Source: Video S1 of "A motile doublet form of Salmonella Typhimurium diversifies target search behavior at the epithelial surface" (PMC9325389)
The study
The authors use microscopy of single bacteria to study Salmonella enterica serovar Typhimurium (strain SL1344 and derivatives) through its growth cycle in broth and during its encounter with epithelial cells. They sort bacteria by shape into "singlets" (about 2 µm long) and "doublets" (typically 3–4 µm, with a visible waist) and measure several properties of each.

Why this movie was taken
It illustrates the motility assay. Live bacteria from a broth culture are put in a thin liquid film on a glass-bottomed plate, with no host cells, and filmed by differential interference contrast (DIC, greyscale, 60x objective, 37°C). Yellow lines appear to be the computed single-particle tracks (TrackMate in ImageJ). Single field; methods give 250 ms intervals, 12 frames. Printed clock: 0.25 to 2.75 s in the frames supplied. Scale bar 9 µm. The movie's own caption was not available: probably wild type, but growth condition and culture age are not stated.

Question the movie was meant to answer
Which bacteria move, how fast, and along what kind of path?

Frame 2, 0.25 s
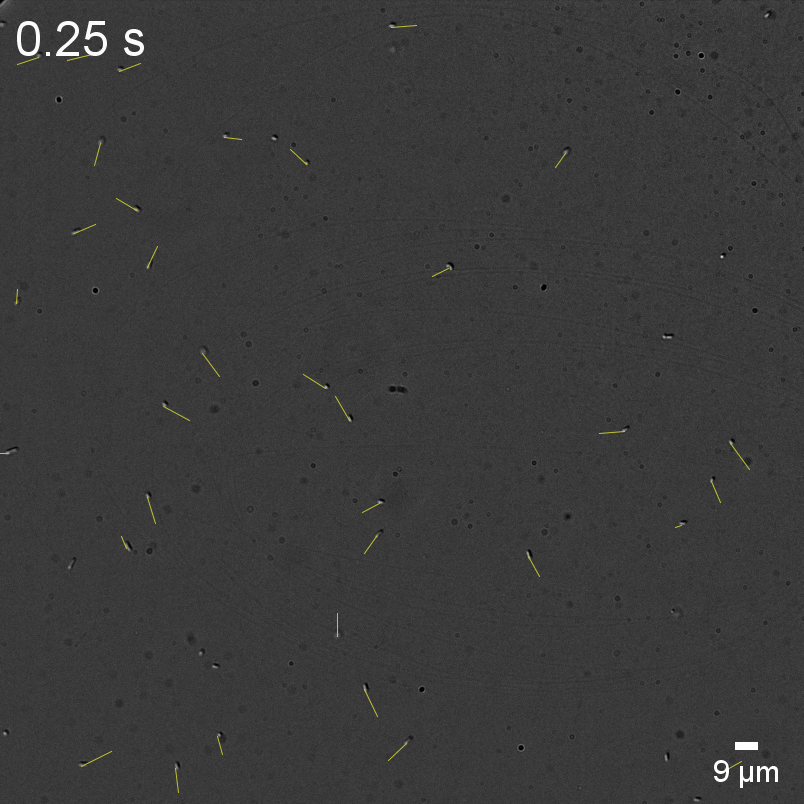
Salmonella Typhimurium is a rod-shaped bacterium that swims with several flagella, helical filaments each turned by an ion-driven rotary motor in the envelope. In other work, counterclockwise rotation bundles the filaments and drives a fairly straight run, while clockwise switching, triggered by phosphorylated CheY, loosens the bundle and reorients the cell in a tumble. DIC does not show the flagella here, so their activity has to be read from each cell's displacement. With no host cells present, the assay isolates the bacteria's own swimming: which cells move, how fast, and how often they turn.

The population is already mixed. Roughly thirty bacteria carry a track, most about 7–12 µm long and covering one 0.25 s interval, so those cells are swimming at about 30–50 µm/s, several body lengths per interval and far beyond Brownian jostling; a few shorter tracks suggest slower cells. Neighbours head in different, even opposite, directions while fixed specks do not shift, which argues against bulk flow and for self-propulsion. Several other rods have no track. Some are attached or non-motile: a long one at the left has stayed in place but turned by about 35–40°. Others are swimmers that have just entered the field or overlap another cell. The dark, pair-like object near the centre spans about 7 µm and lacks the bright-and-dark relief of the rods, so it is probably debris and not a doublet. A single step cannot reveal path shape, so runs and tumbles remain untested.

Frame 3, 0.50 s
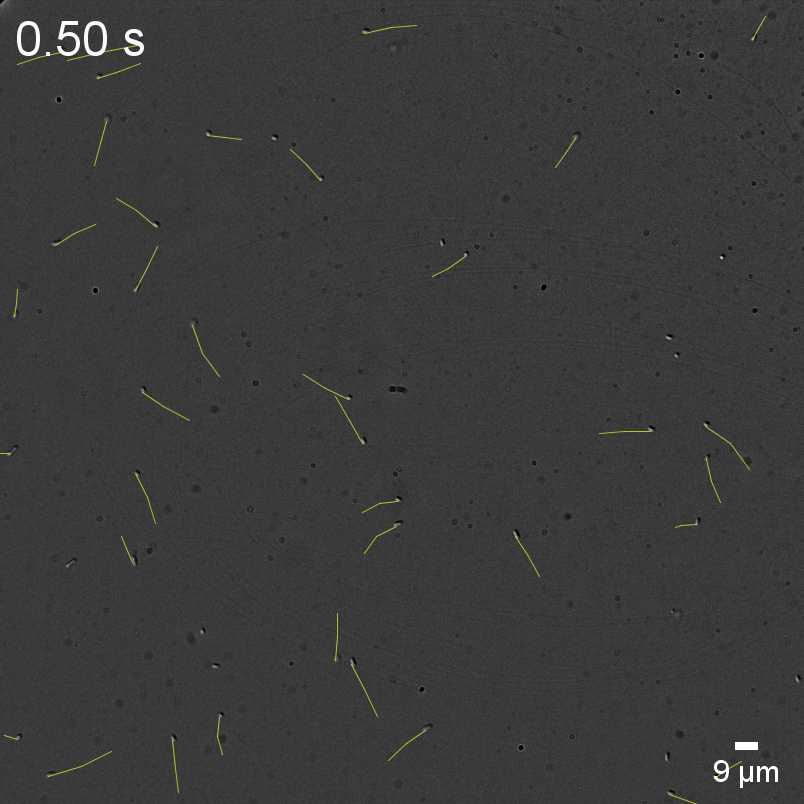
The tracked bacteria keep swimming, most of them in sustained runs. Nearly every track gains a second step about as long as its first (typically 8–12 µm), so many cells hold roughly 30–50 µm/s. Such steady propulsion probably means their flagella stay bundled. A few cells advance only about 4–6 µm per step, perhaps with fewer or less active flagella, or swimming partly out of plane. One of these slow cells, at the left, is sharply in focus and has a long body of about 4 µm, the length given for a doublet.

Most headings change little; the clearest bends, around 20–30°, occur without an obvious loss of speed and could reflect rotational diffusion, drag near the glass or a brief tumble missed between frames. Most of these stronger bends are already clockwise in this view, with one clear counterclockwise exception, so a shared circling of the kind known for flagellated bacteria near surfaces is possible but not yet established.

Several rods stay put, and the long one at the left turns another 40° or so clockwise in place. Three bacteria that lacked tracks near the field edges at 0.25 s have now swum a step; they had only just swum into view, so lacking a track did not mean being non-motile.

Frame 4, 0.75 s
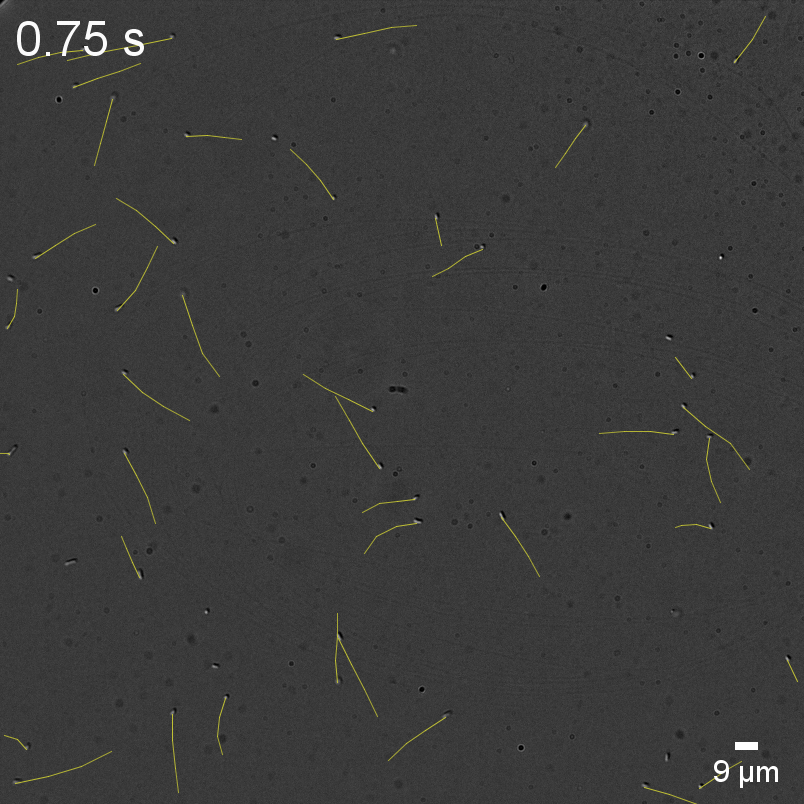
Most bacteria continue their runs without a clear tumble, so propulsion is steady over about 0.75 s. Faster cells again gain 9–12 µm, and one that bent about 20° at its second step has since held its line, as if its flagellar bundle stayed intact through the turn. In other work, enteric bacteria run for about a second and tumble for about 0.1 s, turning 60° or so. The sharpest bend here, roughly 30° clockwise, belongs to a slow cell near the lower-left field edge advancing about 5 µm per step; a brief tumble or surface drag could explain it. Two neighbours passed in opposite directions with no obvious deflection.

Three newly tracked bacteria have each swum 9–11 µm, but none had just started. Two had crossed another bacterium at 0.25 s, when the overlapping bodies could not be told apart, and positions before and after the crossing fit uninterrupted swimming; the third entered at the field edge. Conversely, a long rod at the left field edge has gained nothing since 0.50 s: one pole stays in place, so it has paused or stuck to the glass after arriving.

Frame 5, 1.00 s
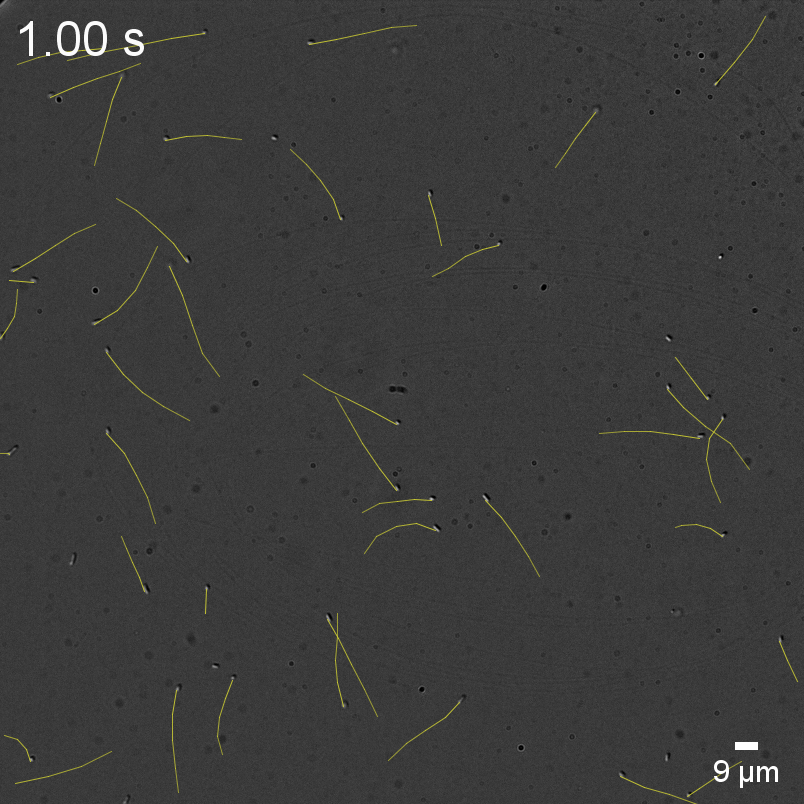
Swimming bacteria still hold their runs after about a second, and most advance 8–13 µm per step without stopping. Their paths now look curved: several cells have turned gradually through 25–75° over their steps at nearly constant speed, and most of the stronger bends are clockwise in this view. Near a solid wall, a counter-rotating body and flagellar bundle are known to bend a swimmer's path one way, and Salmonella swimming along glass follows curved tracks of one handedness (PMC3406100). That probably contributes here, though a minority curve oppositely.

The slow, long-bodied cell below the left-hand swimmers keeps a nearly straight path at about 6 µm per step, as it has from the start, so its low speed looks like a steady property and not a sudden loss of thrust. Two newly tracked bacteria each swam about 10 µm; one entered at the left field edge, and the other had been swimming since the start at 8–10 µm per interval without being linked.

The long untracked rod at the left has reoriented again with almost no displacement. Its axis changed by about 65°, or by about 115° if it kept turning clockwise as in the three earlier intervals. That exceeds typical Brownian rotation in 0.25 s, and three earlier turns in one direction favour a rod driven about an attachment point, probably a tethered flagellum.

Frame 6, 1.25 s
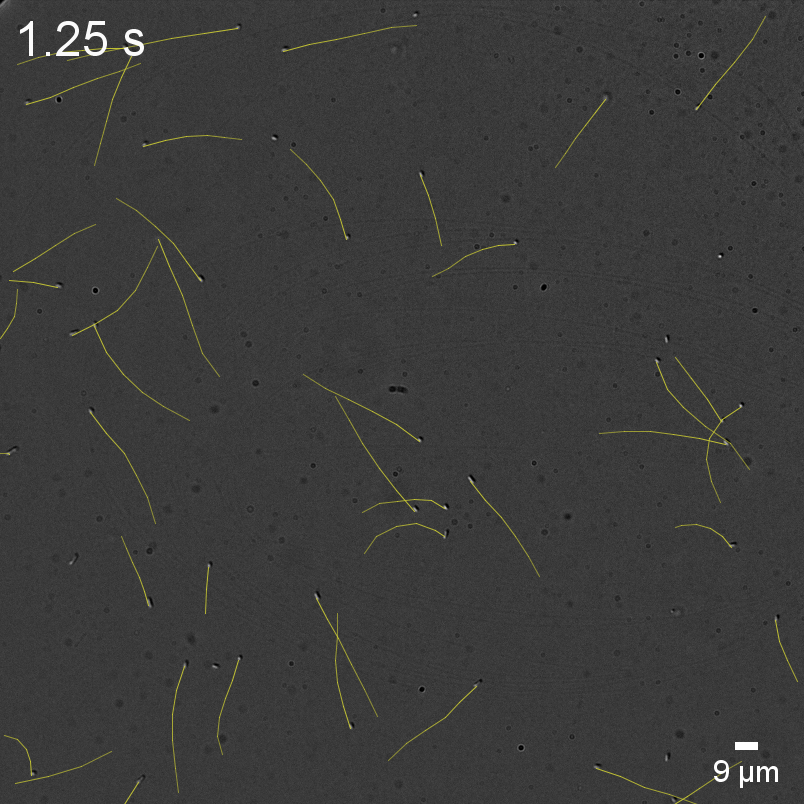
The swimmers stay in sustained runs, most still gaining about 8–12 µm per step, but one gives the best tumble candidate so far. The lower of two neighbouring cells right of centre has turned about 90° clockwise over its whole track. It now advances only about 4 µm instead of 8, and its body lies steeply across its latest step. Slowing together with body misalignment is what a loosening flagellar bundle would produce, although wall drag or an unusually tight curve could look similar. Its upper neighbour bends about 30° clockwise in this step, roughly 60° in total, but loses little speed, which fits gradual surface-induced turning better.

Several other cells keep bending clockwise and a minority the opposite way, as before. The slow, long-bodied cell at the left remains at about 6 µm per step.

Two untracked rods swivel in place while barely shifting, the long one at the left and a shorter one toward the upper right, both clockwise, which is consistent with tethering. The long rod at the left field edge is still held by one pole. A newly tracked rod has swum about 10 µm after entering at the field edge.

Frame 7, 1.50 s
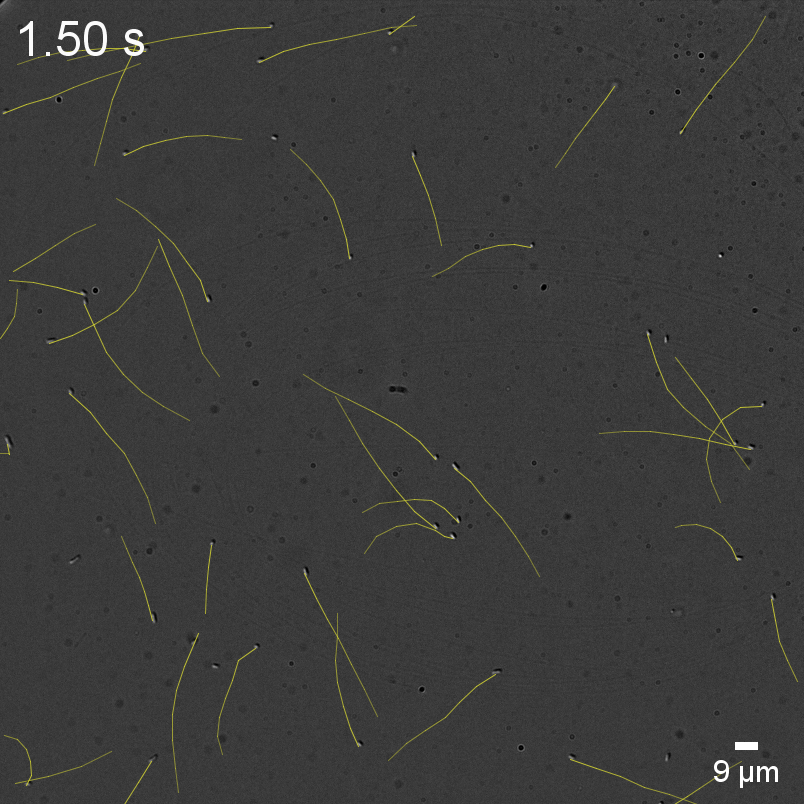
The swimmers remain mostly in runs, but a long rod at the left field edge now shows a different transition: it leaves the spot that held it. It swam into view at 0.25 s and one pole then stayed in place for about a second while its body only swung slightly. Now the body has swung round by about 75° and the whole cell has shifted by about 3 µm. Its new heading is about 100° from the one it arrived on, but the long pause in between means this is probably release from the glass and not a tumble in mid-run. Salmonella is known to stop and then move off again while swimming along surfaces (PMC3406100).

The tumble candidate is less settled. The lower of the two paired swimmers has slowed further to about 3 µm per step, and its heading swung back about 20° counterclockwise as its body reoriented. A steady surface curve would not do that, so disrupted thrust or a wobble is likelier. Its upper neighbour recovered to about 8 µm while still bending clockwise, now about 70° in total.

By contrast, a swimmer below them bent about 40° clockwise in one step with no loss of speed. A newly tracked rod swam about 12 µm after entering at the top field edge. The curved swimmer at the lower left still crept about 4–5 µm.

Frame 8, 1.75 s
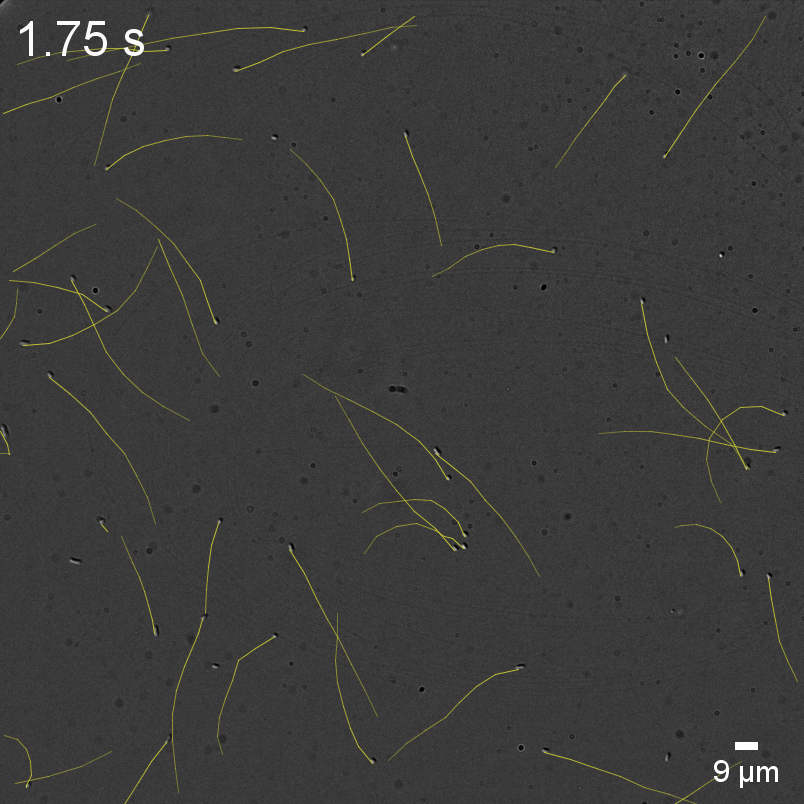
Wall-guided turning now looks like a better account of many of these curved paths than repeated tumbling. The clearest case is a swimmer in the right-hand crossing group. It has turned clockwise by about 130° in small increments, up to roughly 30° per step, while holding about 8–9 µm per step. That is an arc of roughly 20–25 µm radius. A tumble would typically give a more abrupt turn with lost thrust, so its bundle has probably stayed intact while it swims close to the glass. A slower cell below it, at about 6 µm per step, has turned roughly 95° the same way.

The lower paired swimmer recovered from about 3 to 6 µm per step and swung back clockwise by about 30°. That weakens the case for a full tumble and favours a brief loss of thrust or a wobble. The long rod that came free at the left edge advances 4–6 µm, so it is moving but has not reached fast running.

A tightly curved swimmer at the lower left has stopped. A bacterium at the left that was only a faint blur at 1.50 s has sharpened and moved about 4 µm, so it has come into the focal plane and was not an idle cell starting up. The long untracked rod at the left pivots about 45–70° further clockwise in place.

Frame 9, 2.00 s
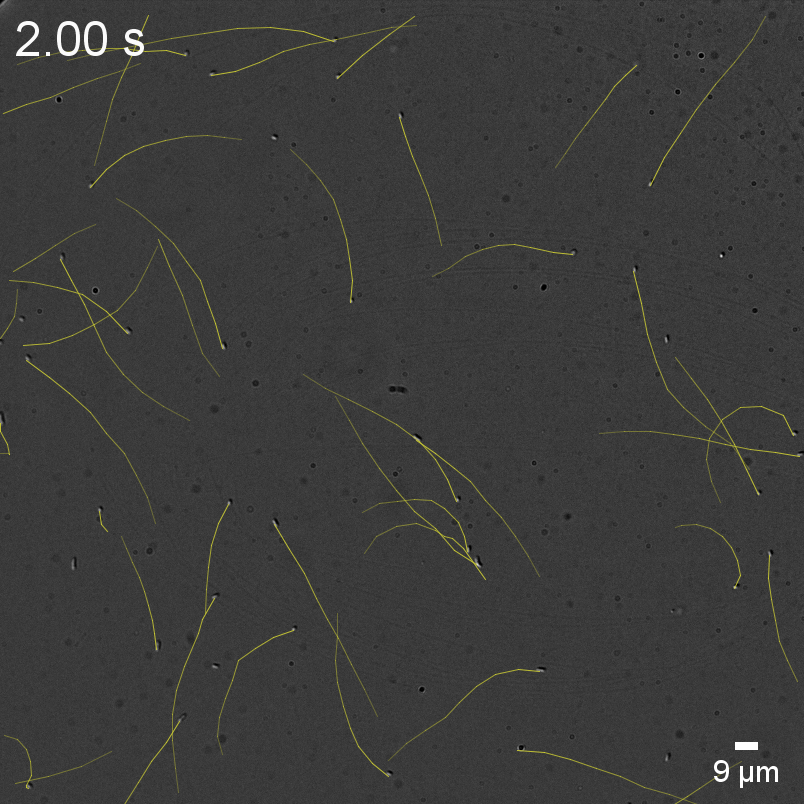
The strongest arcs keep tightening in the same direction without loss of thrust, which further supports continuous swimming near the glass over tumbling. The cell in the right-hand crossing group has turned roughly another 40° clockwise while still covering 8–9 µm, so it has nearly reversed its heading (about 175°) in a U-turn. The slower cell below it turned a similar amount, for about 130° in total, at 5–6 µm per step. Minority swimmers still arc oppositely, perhaps because they are farther from the glass or near another surface.

The lower paired swimmer and a straight-running neighbour now almost overlap. One track extends beyond any clear cell body, so its apparent 15 µm step may be a linking error and not a burst of speed.

The long untracked rod at the left swung through about 75–90° in place, again most simply clockwise, probably by rotating about a tethered flagellum, since jostling alone rarely turns a cell so far this quickly or so often the same way. A second attached rod, toward the upper right, has turned roughly 90–100° clockwise since the start, though it has barely moved over the last few intervals. The curved cell at lower left remains stopped, probably stuck to the glass, and the long rod released at the left edge is leaving the field.

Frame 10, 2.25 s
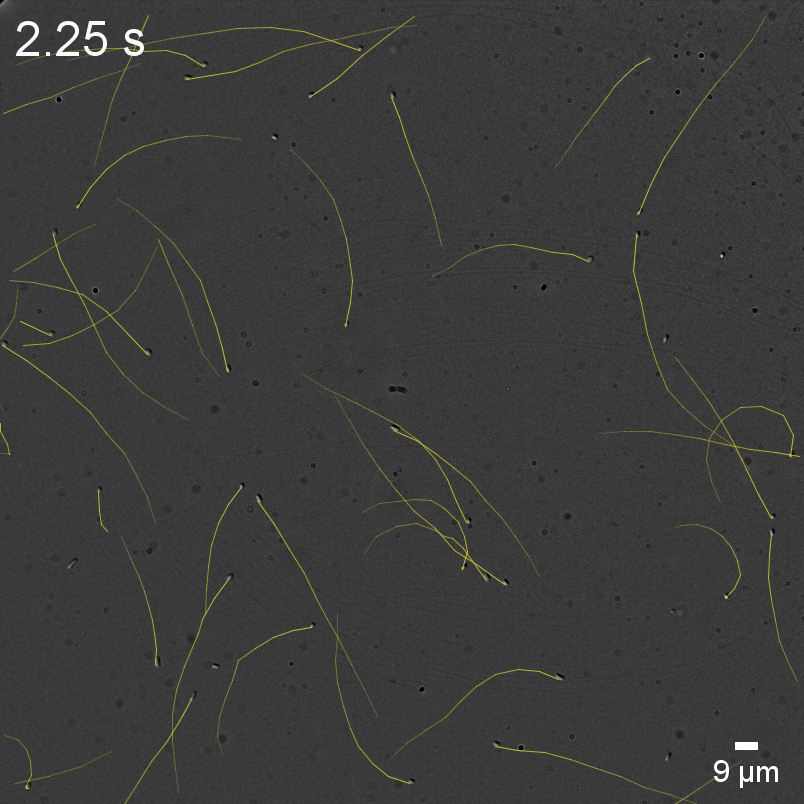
Two swimmers now trace arcs too long and too smooth for random reorientation, consistent with intact flagellar bundles driving cells along the glass. The crossing-group cell turned about 35–40° further clockwise while covering about 8 µm; having passed a full half-turn (about 210°), it is circling more than reversing. Its slower neighbour advanced 5–6 µm and turned more gently, by 15–20°.

The overlapping cells have separated. One body now lies where a track already ended at 2.00 s, so the suspicious 15 µm step bridged a missed detection over two intervals, implying ordinary speed.

A short-tracked bacterium at left has lengthened its steps, from about 4 to 5 to 7 µm. It was a faint blur when first tracked and became sharp at 1.75 s, so it probably climbed or sank into the focal plane: motion in depth is not counted in the track, and its true speed need not have changed. Another bacterium, first seen at the left field edge at 2.00 s, swam about 13 µm, fast enough to have entered from outside the field one interval earlier. The long untracked rod at the left pivoted about 50° further clockwise without translating, supporting tethering.

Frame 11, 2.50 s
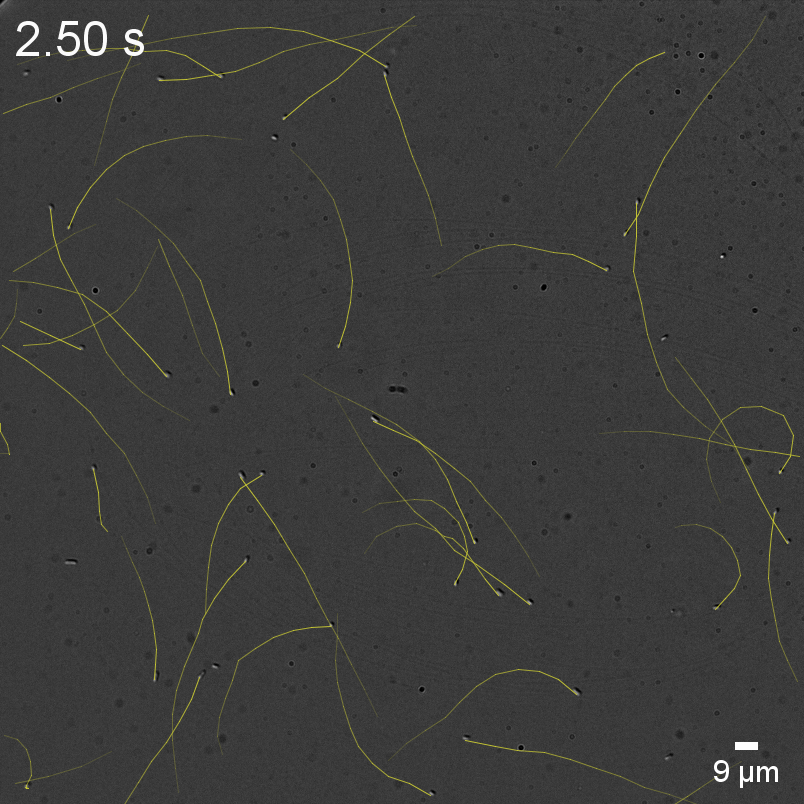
The swimmers hold their speeds, and no idle cell has visibly switched on. The short-tracked bacterium at the left has now advanced about 9 µm with little change of heading and stays in sharp focus, so its run has probably levelled out in the focal plane and its in-plane steps now reflect its real speed; a gradual gain of thrust cannot be excluded. The fast singlet that entered at the left edge swims another 13 µm on the same heading, a sustained run at about 50 µm/s. The lower paired swimmer is back to about 7–8 µm per step, further supporting a temporary loss of thrust.

The crossing-group cell turns about 25° more clockwise at about 8 µm per step (about 235° in total), still consistent with wall-guided circling. Its slower neighbour turns by 10° or less. Several swimmers pass closely without obvious deflection.

Attached rods keep turning. The long one at the left pivots another 45–50° clockwise in place, the one toward the upper right also turns clockwise, and a third at the lower right, nearly fixed until now, swings clockwise by tens of degrees and shows weaker contrast along part of its body, as if one end had lifted. The lower-left cell stays put.

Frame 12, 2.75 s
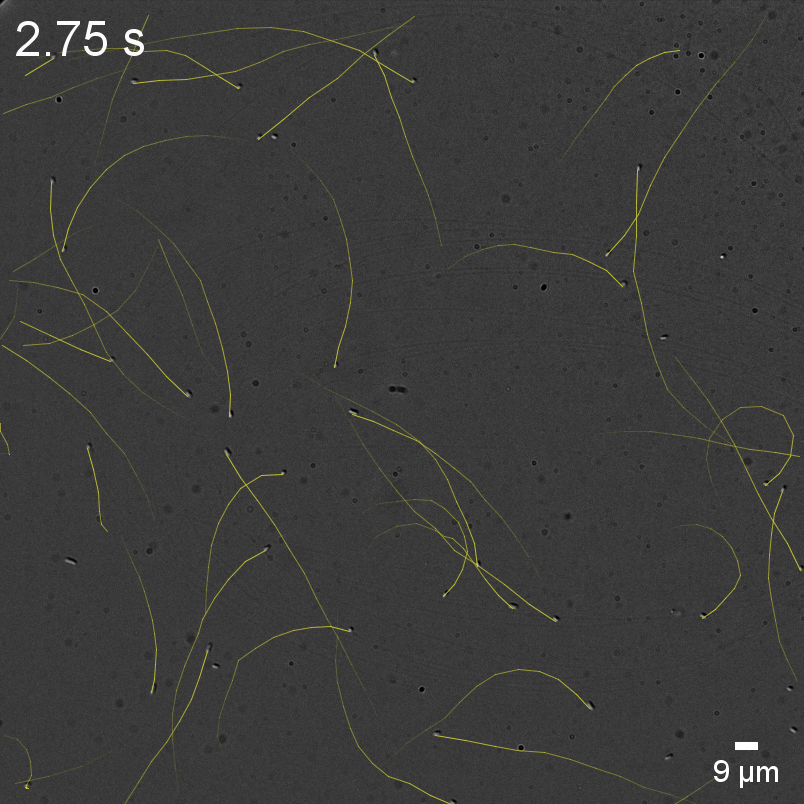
The population finishes as it began: most tracked bacteria are still running at about 7–13 µm per step (roughly 30–50 µm/s), and their paths curve smoothly instead of breaking into repeated run-and-tumble turns. The crossing-group cell adds only about 15° clockwise at about 7 µm, so its arc is loosening. The upper paired swimmer has now turned about 155–160° clockwise in total, at about 6 µm per step. A fast swimmer at upper left has turned some 80° counterclockwise overall, still at 9–10 µm per step. Wall-guided swimming with intact bundles probably explains most arcs, but opposite turning means one shared glass surface cannot explain all of them.

The short-tracked bacterium at the left holds 8–9 µm per step now that it is in focus. A rod that entered at the left edge at 2.50 s swims about 13 µm near the top, and two rods newly appear at lower right, close to the field edge. The long untracked rod at the left pivots about another 15–20° clockwise in place. Length alone does not stop a cell from swimming: several bacteria about 3.5–4 µm long, as long as doublets, have swum throughout at anything from about 24 to 44 µm/s. Their waists are not resolved here, so they cannot be assigned to the doublet class.

